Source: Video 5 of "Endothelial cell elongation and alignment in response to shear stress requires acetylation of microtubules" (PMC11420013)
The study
The authors culture human endothelial cells (aortic or umbilical vein), keep them static or expose them to laminar shear stress (20 dynes/cm2), and test what microtubule dynamics and microtubule acetylation do in the cells' response, using drugs and gene inactivation.

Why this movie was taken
It belongs to a set of live recordings used to check microtubule growth in single cells under different treatments, static or after 48 h of flow. Cells carry EB3-GFP (green), a marker of microtubule growth that also shows microtubule polarity. The file has no caption or treatment label; from file order it may be the DMSO control after 48 h of flow, but this is unsure, as are the exact cell type and flow direction. Single panel, spinning disk confocal, denoised. Stated protocol: one frame every 2 s for 2 min. Scale bar 20 µm.

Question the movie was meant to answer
Is microtubule growth visible in this cell, and where and how does the EB3-GFP signal move over time?

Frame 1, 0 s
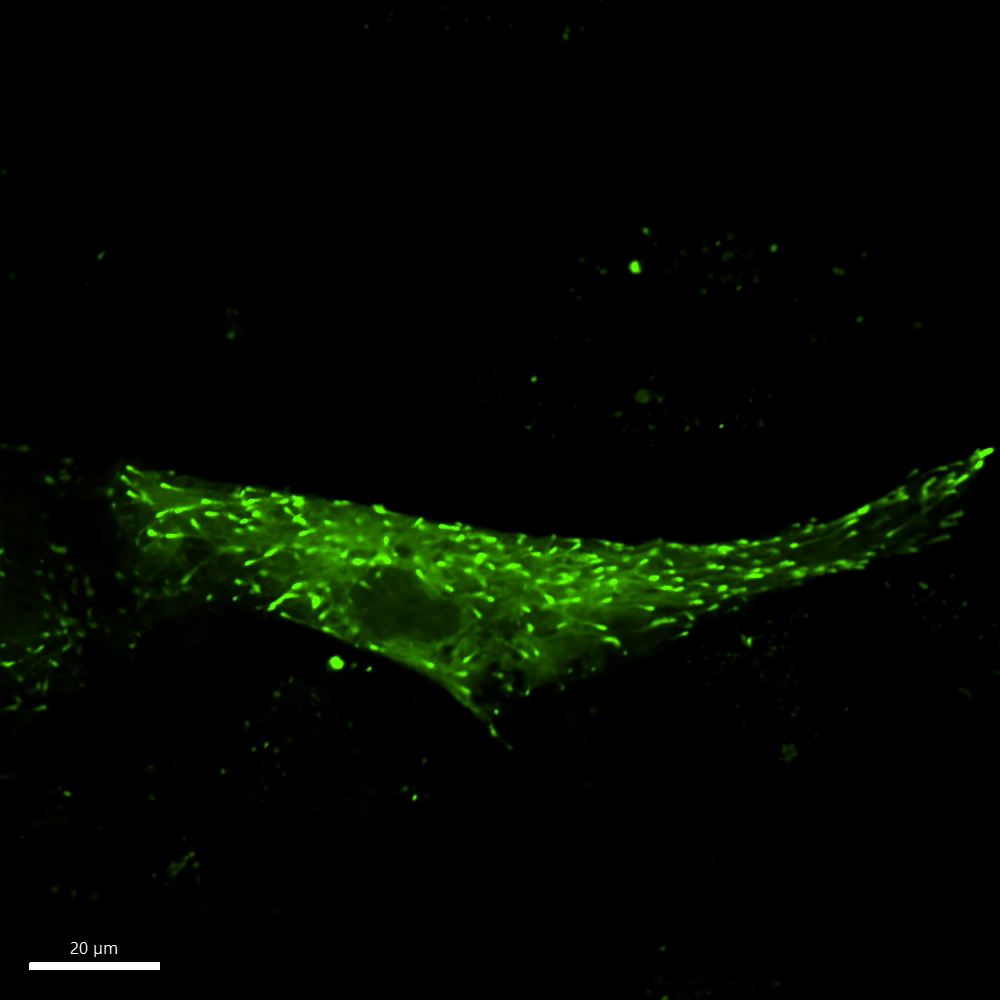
This endothelial cell is filled with microtubules that appear to be growing. A microtubule lengthens as GTP-tubulin adds at its plus end. EB3 binds the young lattice there, exchanging within seconds, and loses its sites as the tubulin's nucleotide state matures behind the tip. EB3-GFP therefore forms a comet only on a growing end, and the comet vanishes when growth pauses or switches to shrinkage. Shrinking and stable microtubules, including many acetylated ones, go largely unmarked.

Here hundreds of short comets, about 1–3 µm long, fill a spindle-shaped cell roughly 130 µm long. In the long, narrow arm most lie along the cell axis and some gather at its very tip, while around the nucleus their orientations are more mixed. The nucleus is a dark oval because EB3 is largely excluded from it. The cytoplasmic haze is probably soluble EB3 plus weak binding along microtubule lattices. A neighbour at the blunt end carries dimmer comets, probably from lower expression.

The authors' side-by-side video shows this same cell, labelled as the control after flow among human aortic endothelial cells. Its elongation fits flow adaptation, but their static control also tapers, so shape alone would not have settled it. The comet shapes imply active polymerization; the coming frames must show whether the comets advance, how fast, and toward which end.

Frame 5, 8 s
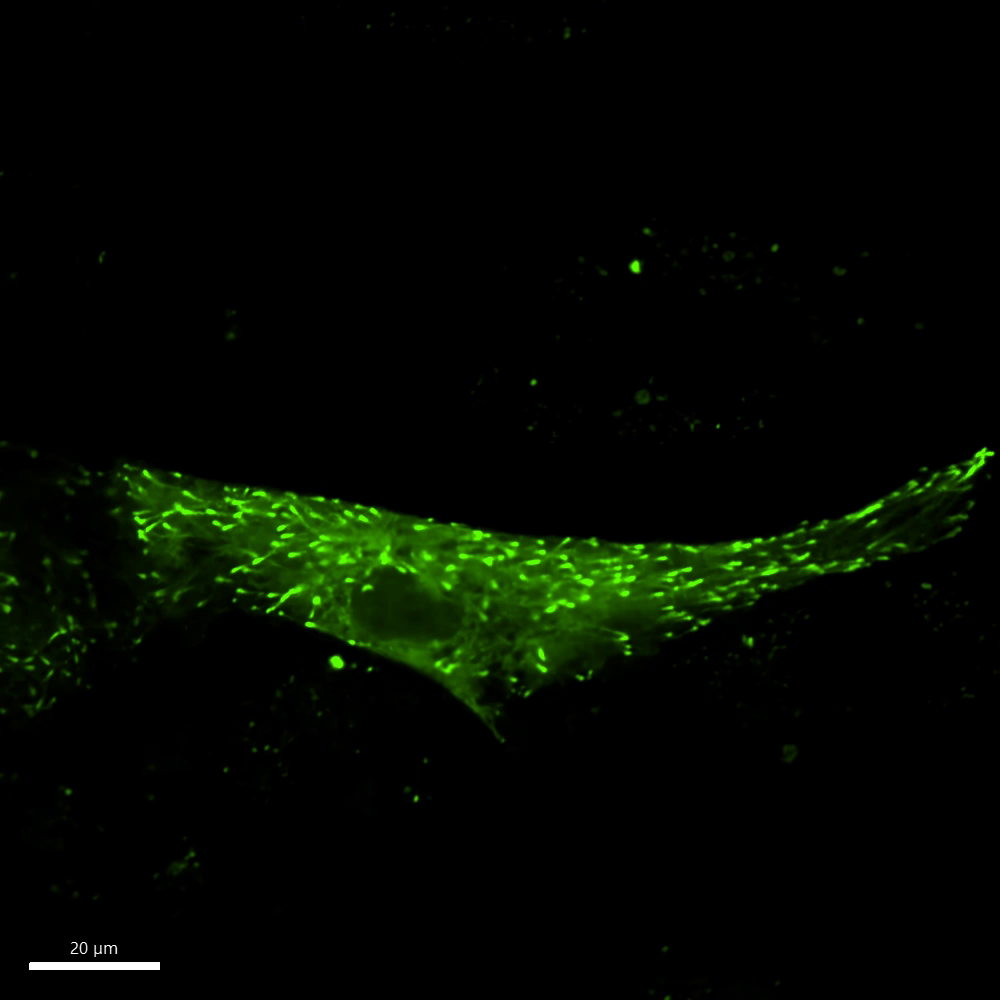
The microtubules are growing: comets advance between frames while the nucleus and most of the cell outline stay put, so the plus ends are moving through a nearly stationary cell. A pair beside the lower flank, on the arm side of the nucleus, moves outward by about 3–4 µm in 8 s (0.4–0.5 µm/s), within the range reported for EB3 in other cultured cells.

The polarity is mostly plus-ends-out. Bright heads lead toward the blunt end on one side of the nucleus and into the arm on the other, with fainter tails trailing behind. The mixed orientations I noted near the nucleus look partly radial, since comets and fibres fan out from a focus at its edge. That is probably the centrosome, although Golgi-nucleated microtubules could contribute.

In the short lower process, a comet near the tip barely advances and then fades by 6–8 s. Its microtubule probably paused or began shrinking at the boundary, though it may have left focus.

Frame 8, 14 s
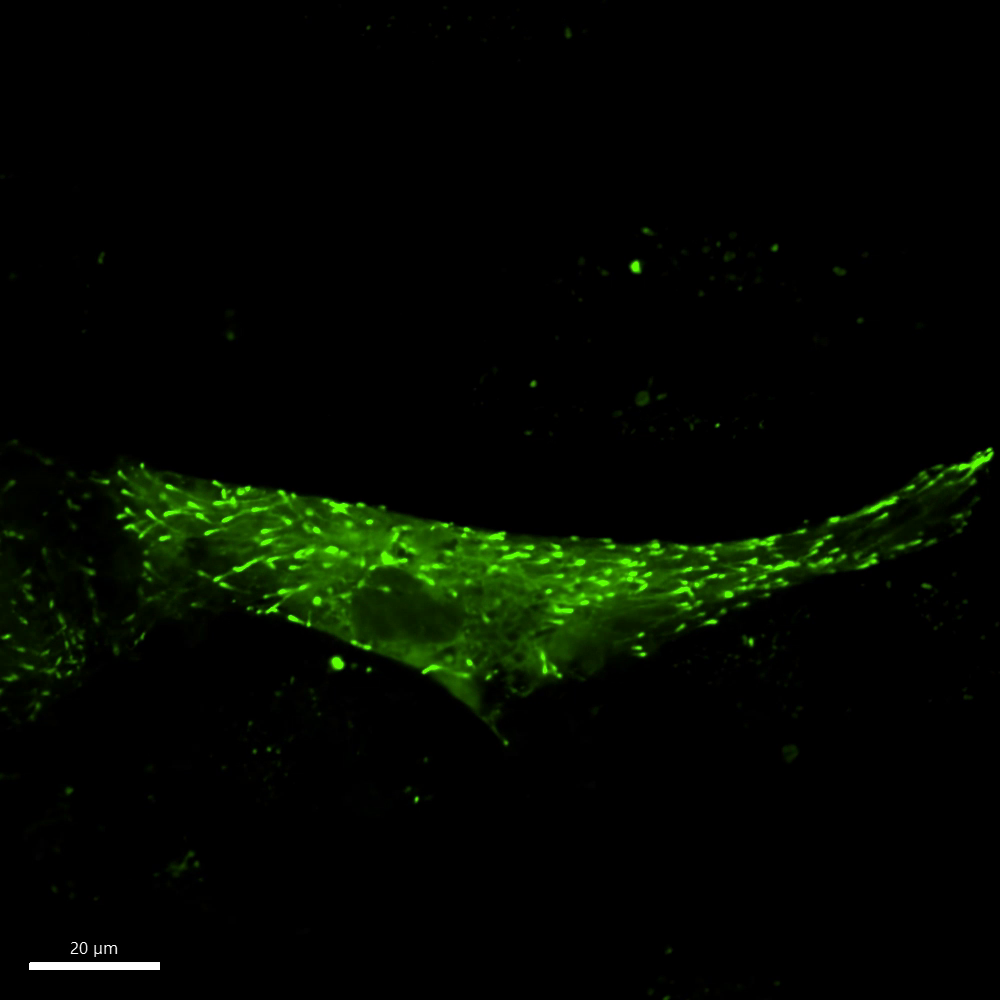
Plus ends keep growing outward from the nuclear region, into both the blunt end and the arm, at a fairly steady pace. One of the lower-flank pair advances about another 2.5 µm in 6 s (0.4 µm/s), and the leading comets at the blunt end move into the margin. A round spot between the nucleus and the lower edge stays put while comets move around it; it is probably an aggregate or vesicle, and it argues against drift of the whole cell.

The focus at the nuclear edge persists and stays bright while comets around it change, which strengthens the centrosome reading, though individual nucleation events cannot be resolved.

Near the base of the short process, a microtubule bends as it grows, leaving a curved trail that points back toward the blunt end. The cortex or existing microtubules may be guiding it.

At the process tip, the EB3 signal at 8 s ends about 1 µm short of its earlier limit, and the small spot there brightens by 12 s and creeps outward by only about 0.5 µm. That could be slow regrowth of the earlier microtubule, a new arrival, or the tip itself moving.

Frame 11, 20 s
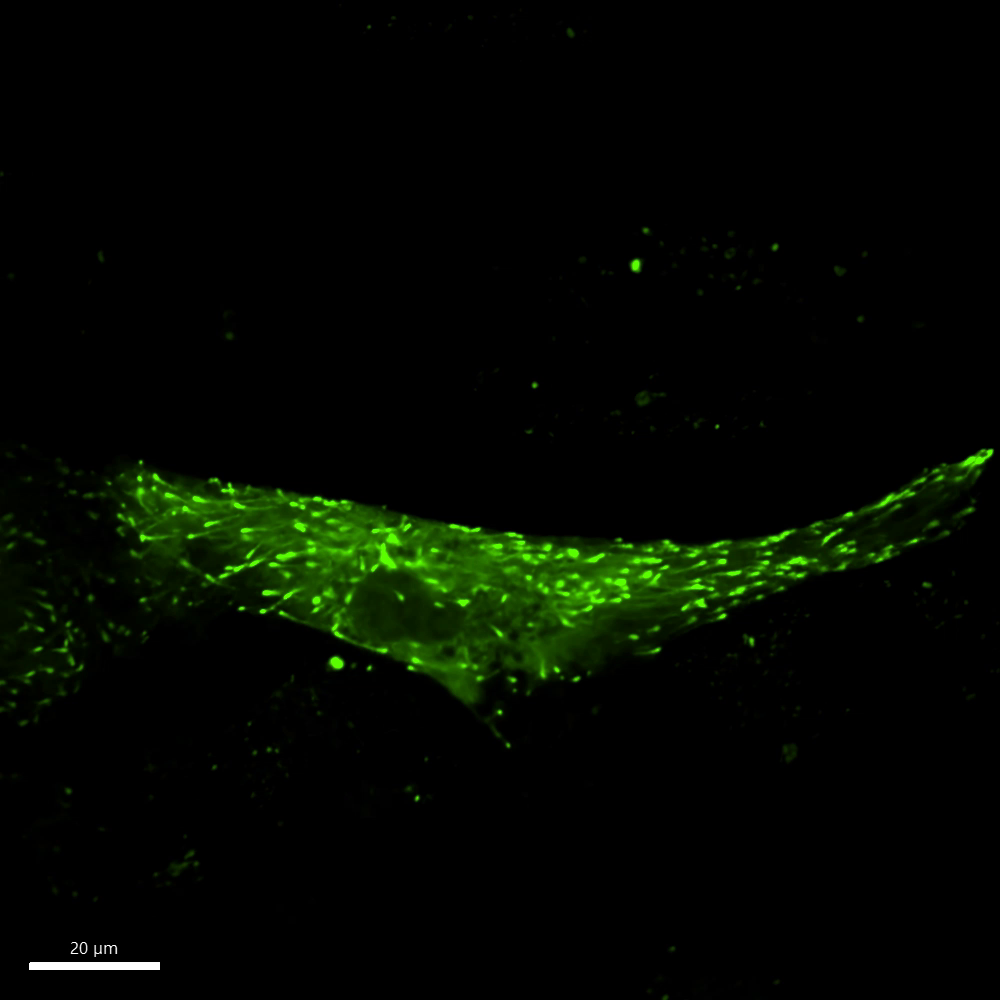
Growing microtubules now follow the cell's lower edge as well as its long axis, and they do so in both directions. The microtubule that bent near the base of the short process keeps extending along the boundary toward the blunt end, its tip covering about 2–2.5 µm in 6 s. Ahead of it, one comet runs along the edge beneath the nucleus the same way, while another runs toward the process at about 0.4 µm/s. Growth along the edge supports guidance by the cortex or by existing bundles of mixed polarity, though the frames cannot separate the two.

A short comet also crosses the nuclear area toward the arm side at about 0.4 µm/s. Its microtubule is probably in the thin cytoplasm above or below the nucleus, since EB3 is otherwise sparse there.

At the blunt margin, several long leading comets have given way to smaller, dimmer spots, as expected if plus ends pause or undergo catastrophe at the boundary; loss of focus could look similar. In the short process the tip spot creeps outward by well under 1 µm, and a spot beside its middle brightens by 18 s without clearly advancing, so neither yet demonstrates fast growth there.

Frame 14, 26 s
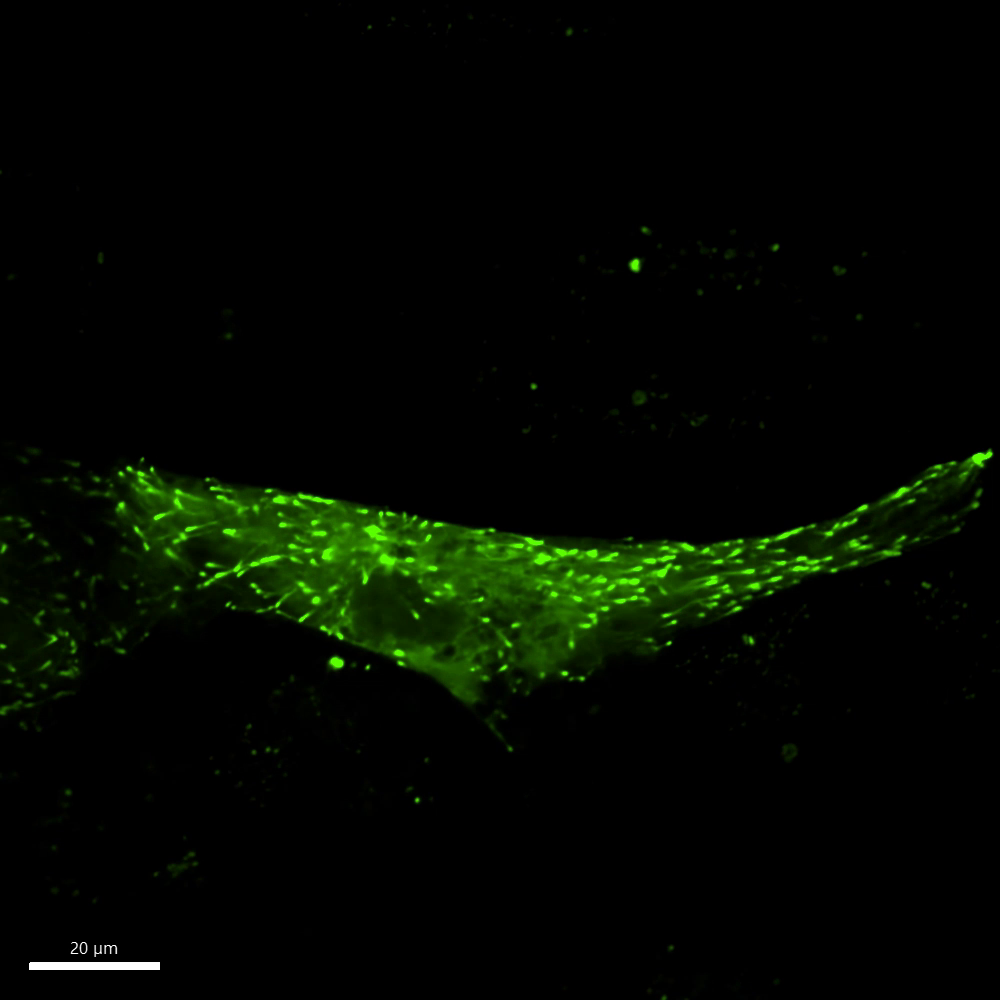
The cell keeps growing microtubules outward without a visible slowdown, and the focus beside the nucleus now looks more complex. The cluster of comets already forming between it and the nearby margin at 20 s brightens, so that by 24–26 s there are two bright clumps roughly 4–5 µm apart, with short comets between them and the margin. Probably several plus ends are leaving one centrosome in different directions, but a second nucleation site, such as Golgi membrane, would look similar. This tempers my single-centrosome reading.

The comet over the nucleus continues away from this focus at about 0.6 µm/s, faster than before, as expected for a plus end growing outward. In the arm, comets remain nearly parallel to the cell axis, and EB3 stays concentrated at the far tip, suggesting several growing ends converge there.

In the short process, the side spot dims by 24 s and lies slightly farther out when it is faintly seen again at 26 s, while the tip spot moves by only about 0.5 µm, so sustained growth there remains undemonstrated.

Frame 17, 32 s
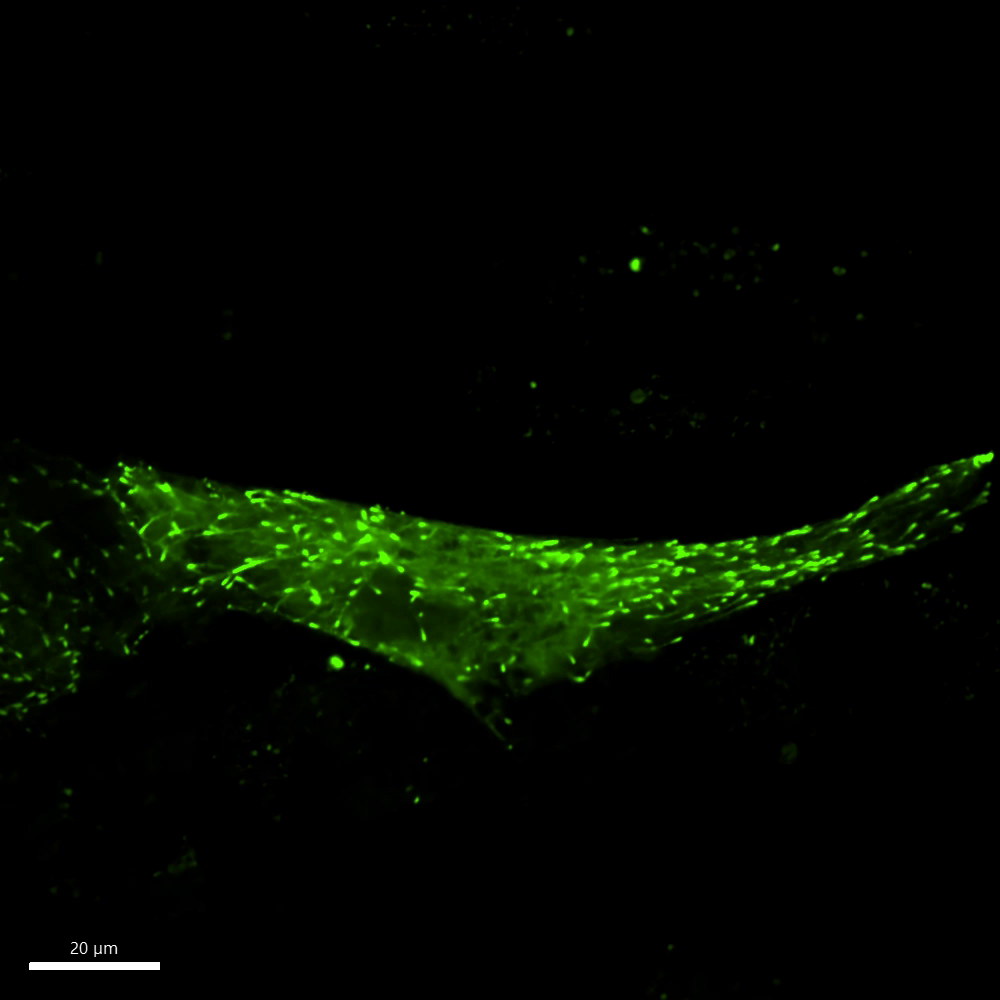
The microtubule crossing the nuclear area keeps growing away from the perinuclear focus. Its comet has advanced at least 3 µm in 6 s (about 0.5 µm/s or slightly more) and is nearing the far nuclear edge, so this plus end has grown persistently across much of the nuclear area. By 30–32 s another comet appears behind it at the nuclear border, possibly on a similar path.

The two clumps at the focus now behave differently. The one at the nuclear edge stays put, whereas the one nearer the cell margin loosens into several short comets. This makes the inner clump the better candidate for the centrosome, with the outer one probably a transient cluster of plus ends, though a Golgi source remains possible.

Toward the blunt end, comets overlap into a long streak, suggesting that several microtubules grow along a shared bundle. EB3 persists at the arm tip. In the short process, the tip spot fades by 30 s and returns at 32 s without advancing, but the side spot now moves outward by about 1 µm, a first hint of slow growth there.

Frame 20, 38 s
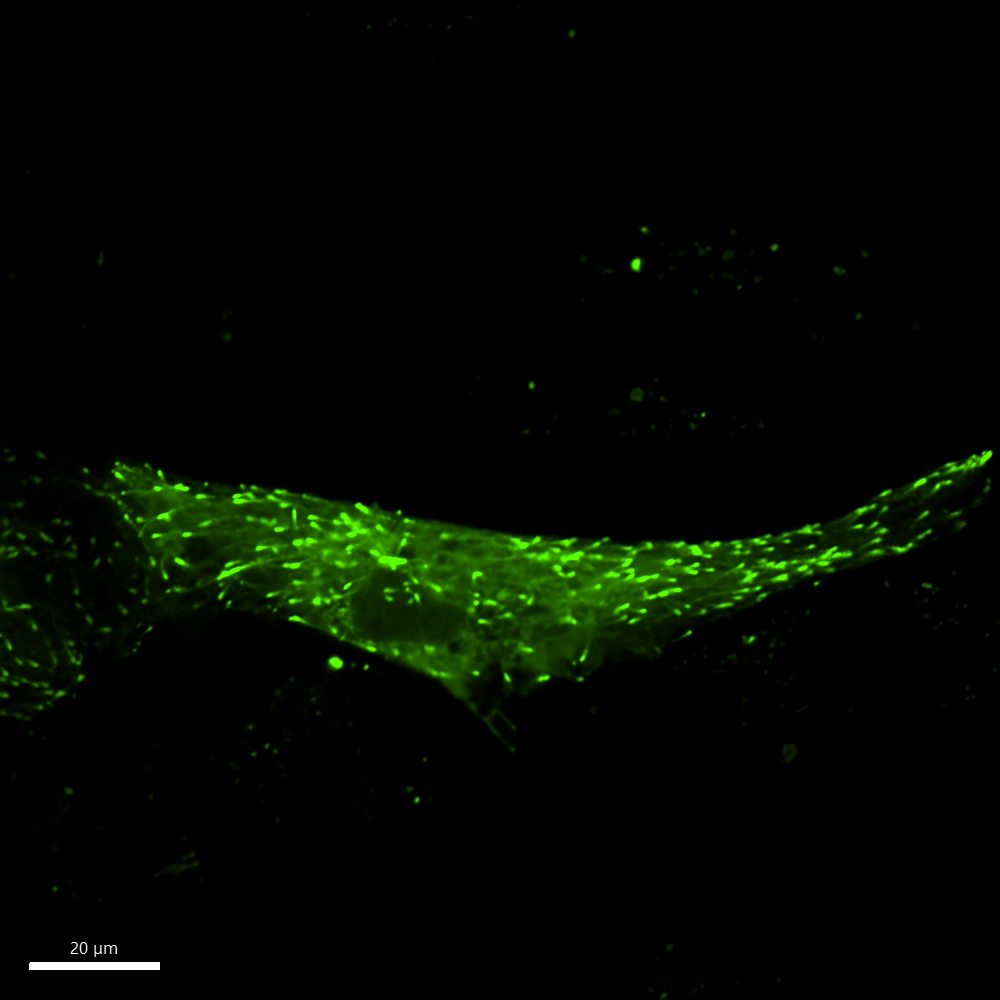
The microtubule that crossed the nuclear area slows as it reaches the far nuclear edge. Its comet gains about 1.5–2 µm, mostly before 36 s, and is faint by 38 s against the brighter cytoplasm beyond the nucleus. That fits a pause or the start of catastrophe, but the brighter background or a small focus change could hide the tip.

At the nuclear-edge focus, EB3 brightens and spreads into a bar about 4 µm long, while short comets fan toward the blunt end and margin. Several plus ends probably overlap close to where they are nucleated. The site's persistence still favours the centrosome, though single births remain unresolved.

In the short process, thin strands now form a small fork. Its side spot advances roughly 1–1.5 µm in 6 s (about 0.2 µm/s), continuing the outward movement seen since 26 s, while the tip spot moves only about 0.5 µm. This supports slow extension of the side branch, either by microtubule growth or by a thin protrusion containing soluble EB3.

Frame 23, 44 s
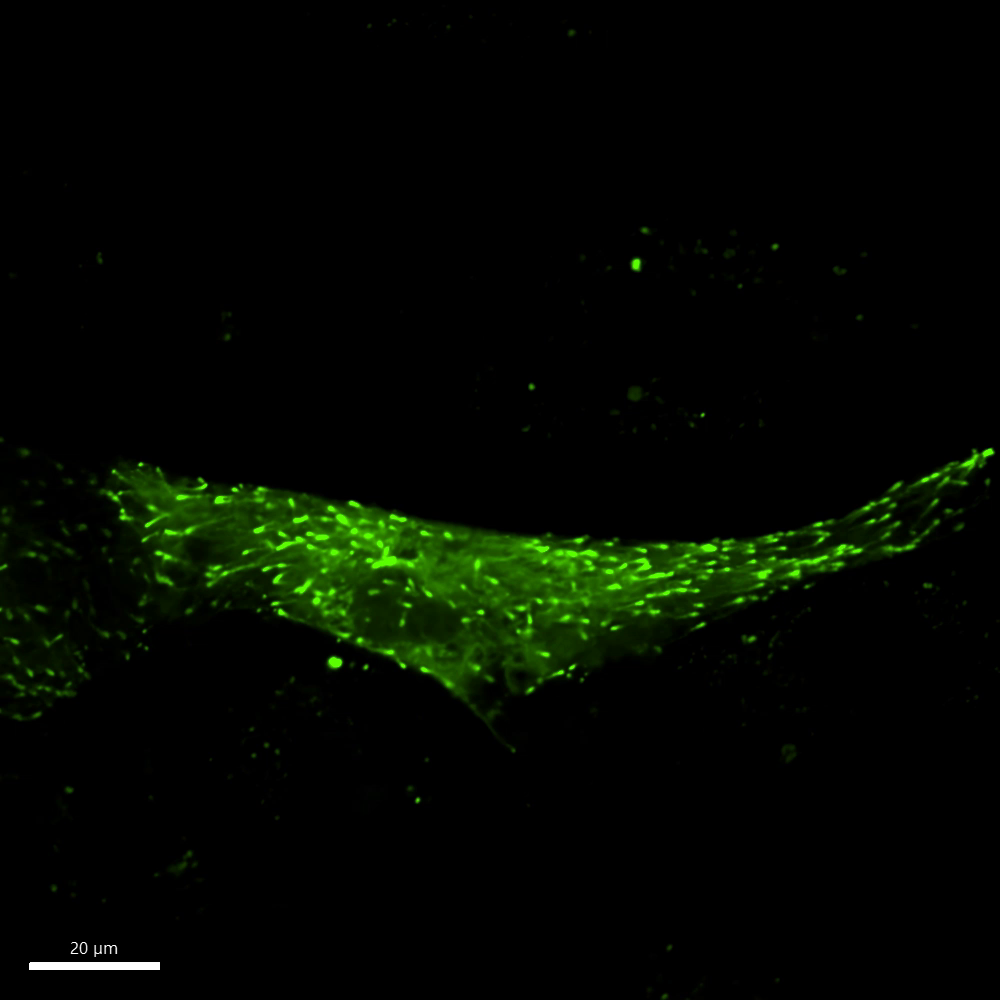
Microtubules keep growing out from the perinuclear focus, and more than one now crosses the nuclear area. Two comets that had just entered it at 38 s reach about 2.5–3 µm farther toward the lower edge by 44 s (0.4–0.5 µm/s). The earlier crossing was therefore not a lone event: the cytoplasm above or below the nucleus lets several plus ends through, although the comets cannot be tracked without ambiguity between every frame.

The focus itself stays in place as a bright bar with a short spur. It is probably replenished by new growing ends, since EB3 leaves older lattice within seconds.

Along the lower edge on the arm side of the process, a comet moves roughly 2.5 µm toward the arm with its tail trailing toward the process, and another follows behind it, again fitting cortical or bundle guidance.

In the short process, the side strand of the fork disappears by 42 s and the tip spot barely moves. This weakens my hint of extension: the strand may have shrunk, retracted or left focus.

